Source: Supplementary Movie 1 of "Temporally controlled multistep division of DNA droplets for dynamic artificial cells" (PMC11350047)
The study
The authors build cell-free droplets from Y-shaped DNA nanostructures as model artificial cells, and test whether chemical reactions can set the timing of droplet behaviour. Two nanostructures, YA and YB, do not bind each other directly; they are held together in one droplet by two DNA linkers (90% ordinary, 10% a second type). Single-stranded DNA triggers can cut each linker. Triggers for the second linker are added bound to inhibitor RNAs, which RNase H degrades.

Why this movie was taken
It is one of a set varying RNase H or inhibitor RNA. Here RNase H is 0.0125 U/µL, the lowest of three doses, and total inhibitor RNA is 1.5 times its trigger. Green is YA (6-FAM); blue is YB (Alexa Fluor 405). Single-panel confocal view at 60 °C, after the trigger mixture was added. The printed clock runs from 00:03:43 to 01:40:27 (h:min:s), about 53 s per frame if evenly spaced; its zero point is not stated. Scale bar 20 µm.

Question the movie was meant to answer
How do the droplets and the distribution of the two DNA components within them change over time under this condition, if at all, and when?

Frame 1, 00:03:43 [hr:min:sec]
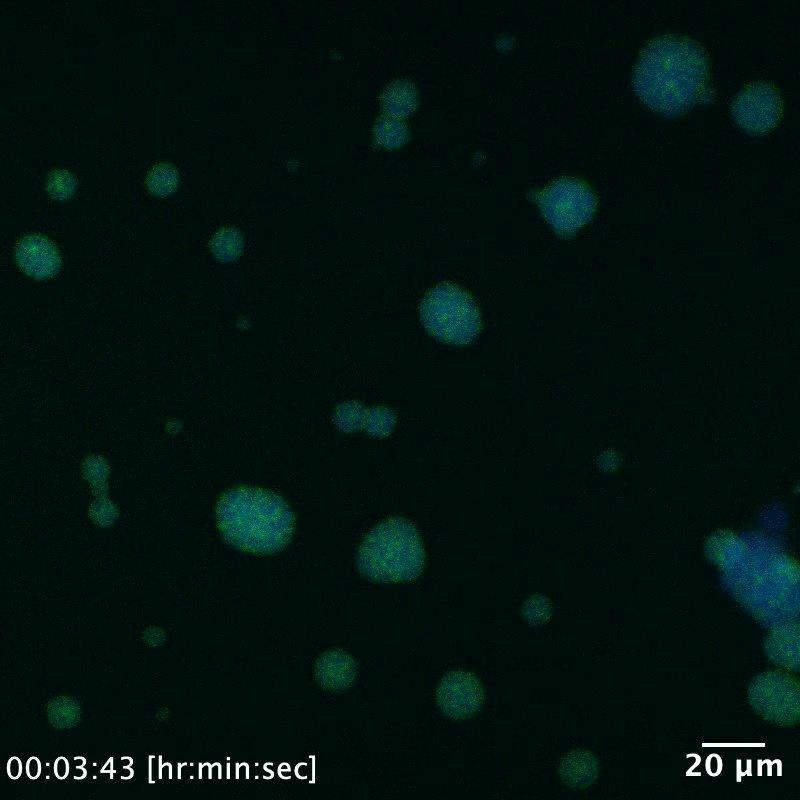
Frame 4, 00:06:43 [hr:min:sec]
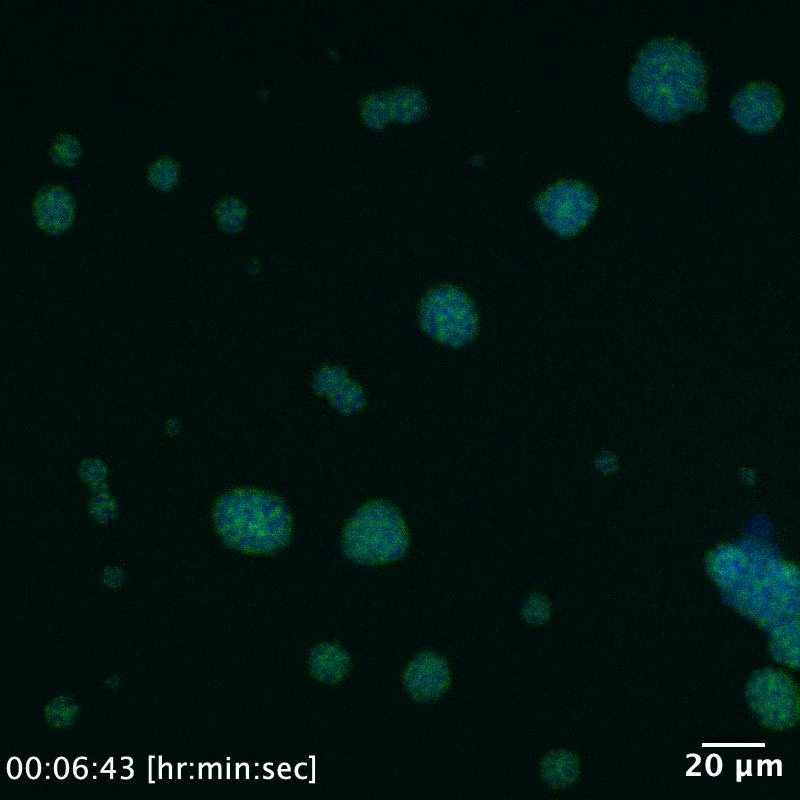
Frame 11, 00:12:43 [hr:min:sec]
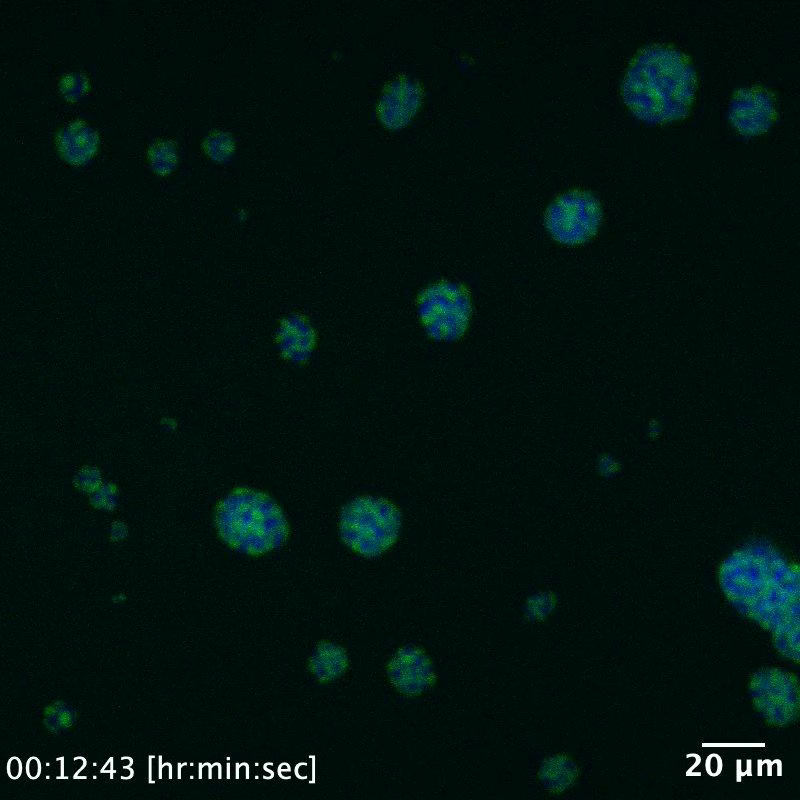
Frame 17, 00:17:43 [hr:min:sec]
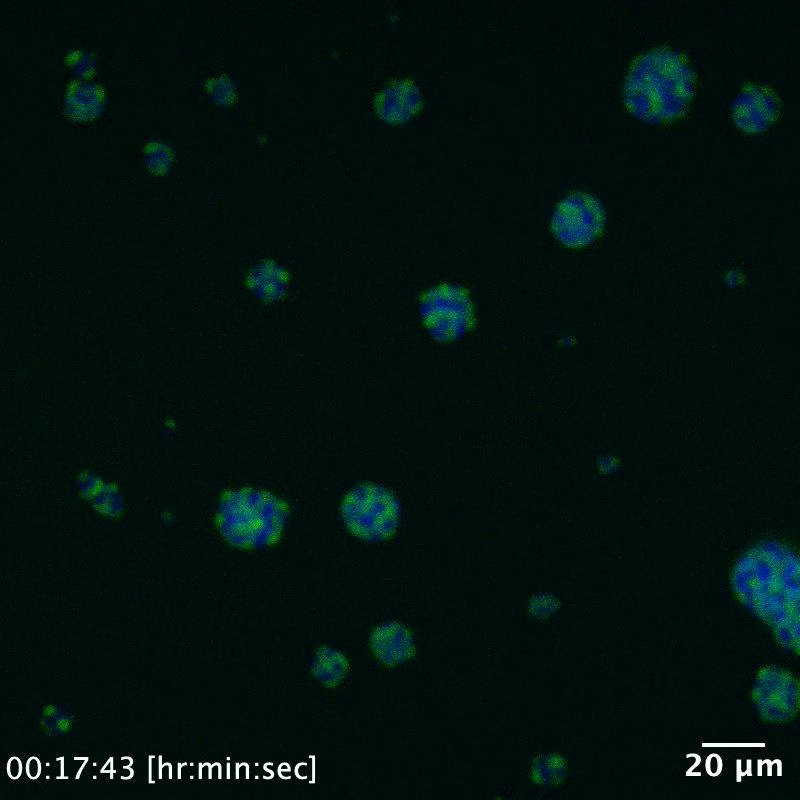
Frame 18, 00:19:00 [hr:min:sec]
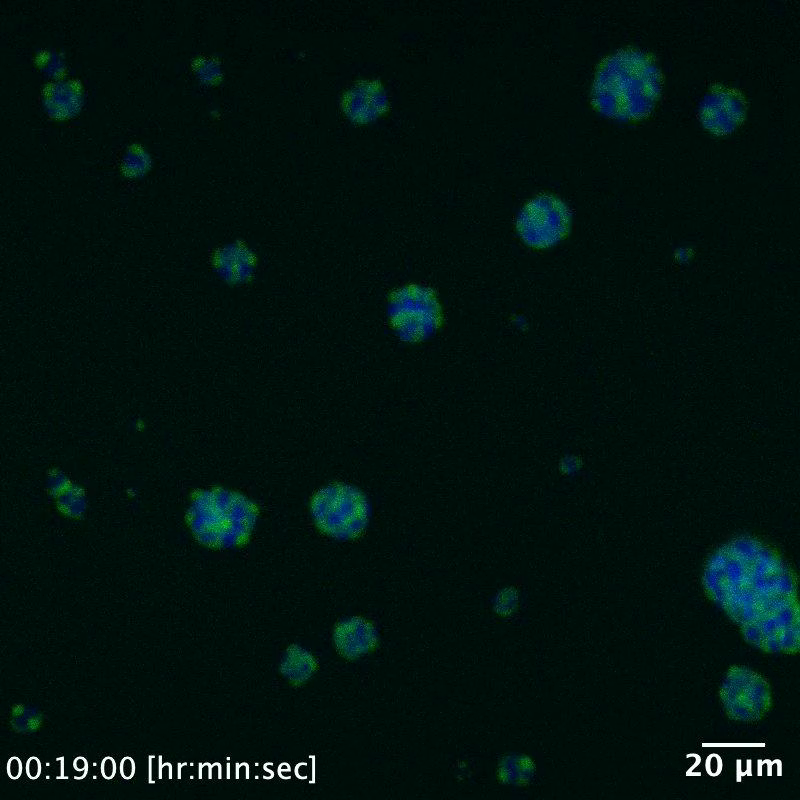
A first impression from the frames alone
Unanchored bodies drift one way through the whole movie while even tiny resident pairs stay put, so many droplets are probably stuck to the chamber surface. Seen: several small droplets move toward the top of the field for tens of minutes at roughly 3–5 µm/min by eye. One starts as the necked pair left of centre and leaves the top at about 00:36. A body of three YA beads around YB enters at the bottom near 01:04 and moves the same way until it reaches the central droplet. Meanwhile two pairs only a few micrometres across stay within a few micrometres for over an hour. The three YA beads of the droplet below the edge body keep their angles within several degrees from about 00:53. Inference: residents are anchored to the glass, which would hold YA and YB in place after bridges are lost and bias any detachment timing based on visible gaps.

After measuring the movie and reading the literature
Some DNA droplets stick; free ones drift past
In this movie 16 droplets, including pairs only a few micrometres wide, stayed almost in place for over an hour while at least eight others drifted mostly one way at about 2–5 µm per minute, which fits some droplets being stuck, probably to the chamber floor, while free ones are carried past.

Two tests that the interpretation needs could not be made. There is no z-stack, so contact with glass is inferred. The main movie gave no clean separations to time, so a timing bias is untested.

What is seen is clear. After removing duplicate frames and one sideways field jump, 16 bodies followed through almost the whole movie moved at no more than 0.29 µm/min, including two tiny pairs at 0.03–0.04 µm/min. Beside them, seven early bodies and a late three-YA body moved at about 1.6–4.7 µm/min. Of 14 fast track segments, 13 went up by 20 µm or more; one tiny bead went sideways. Staying put did not depend on size here (0.79–0.88 fixed in all five classes), although 43 of 238 windows had intermediate speeds.

The best explanation is that residents are held. A free 4 µm body in warm buffer should wander several micrometres a minute (inference); residents jitter about 0.3 µm and mobile bodies 1.8 µm. In S4, YA beads keep their place for about 20 minutes while YB partners leave. What carries the free bodies is unsettled. Speed does not rise clearly with size, which suggests flow, but the shared top-ward bias in four movies suggests a tilt.

The wider claims need narrowing. Only S4, of four other movies, resembles this one; S2 and S3 are mostly mobile, with larger bodies slower, and S5 is a continuum. Anchored bodies are not frozen: in one tiny pair YB swings through 170° about YA, while the three-YA resident is rigid to 7–9°. The paper's ratio uses binarised colour pixels, not gaps, and the drifting three-YA body also kept two beads in contact for tens of minutes, so contact is no proof of anchoring.

A side lead is that YA may be what sticks. YA moved less in 16 of 19 resident pairs and stayed in 5 of 5 strictly one-sided separations, but two other events had YB staying and pooled counts show no colour difference in any of five movies. Size is a confound.

The paper uses BSA-coated glass; the passages I found do not discuss sticking, and Fig. 4 shows no motion. A reviewer noted drift and jumps. Similar droplets on BSA glass are reported in PMC10044877 without mention of pinning in the passages read. Condensates wetting glass are known (abstract only). This is a real, mainly technical caution.

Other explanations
1. Stage drift or field jump: rejected. Both groups share each frame; drift is about 2 µm over f58–111. Under 3%.
2. Size or sedimentation alone: not supported in the main movie (fixed fraction flat with size). Supported in part in S2 and S3, where median speed falls from about 2–2.7 to 1.1–1.2 µm/min, and in S4 the smallest class is less fixed (0.53 against 0.73–0.87). About 10% as main cause here.
3. Residents in a quiet fluid layer, mobile ones higher: the moving three-YA body crosses beside a resident in the same focal plane, and suppressed jitter argues against it. No z-stack. About 5%.
4. Tilt instead of flow: the top-ward bias in main, S2, S3 and S4 favours tilt; no rise of speed with size favours flow, but n = 17 windows and S3 shows a weak rise (rho 0.19, p = 0.06). About 40%; compatible with anchoring.
5. Self-propulsion: mixed and divided bodies move the same way. Under 3%; not tested directly.

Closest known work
Nearest opened: PMC10044877 (by passages), Y-motif DNA droplets on BSA-coated glass; same droplets and coating, no pinning in the passages found.
PMC13507995 (opened by passages): immiscible DNA droplets on BSA-coated glass; treats wetting between droplets, no fixed/mobile split found.
PMC11350047 (opened by passages): source; same movies, motion not analysed in passages found.
PMC10586374 (abstract opening only, a check, not opened): macromolecular condensates wet common surfaces and need passivation; the general effect is known.
Left as new: only the counts of fixed and mobile DNA droplets in these movies and the YA lead.

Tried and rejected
Drift or jump as cause. Size as main cause in this movie. Colour-specific mobility by pooled counts: no difference in 5 of 5 movies; one size class of the main movie reached p = 0.02 uncorrected. Automatic separation search: 0 events in the main movie, 8 in S2–S5, so separation times of residents and mobile bodies could not be compared. One script failed on syntax.

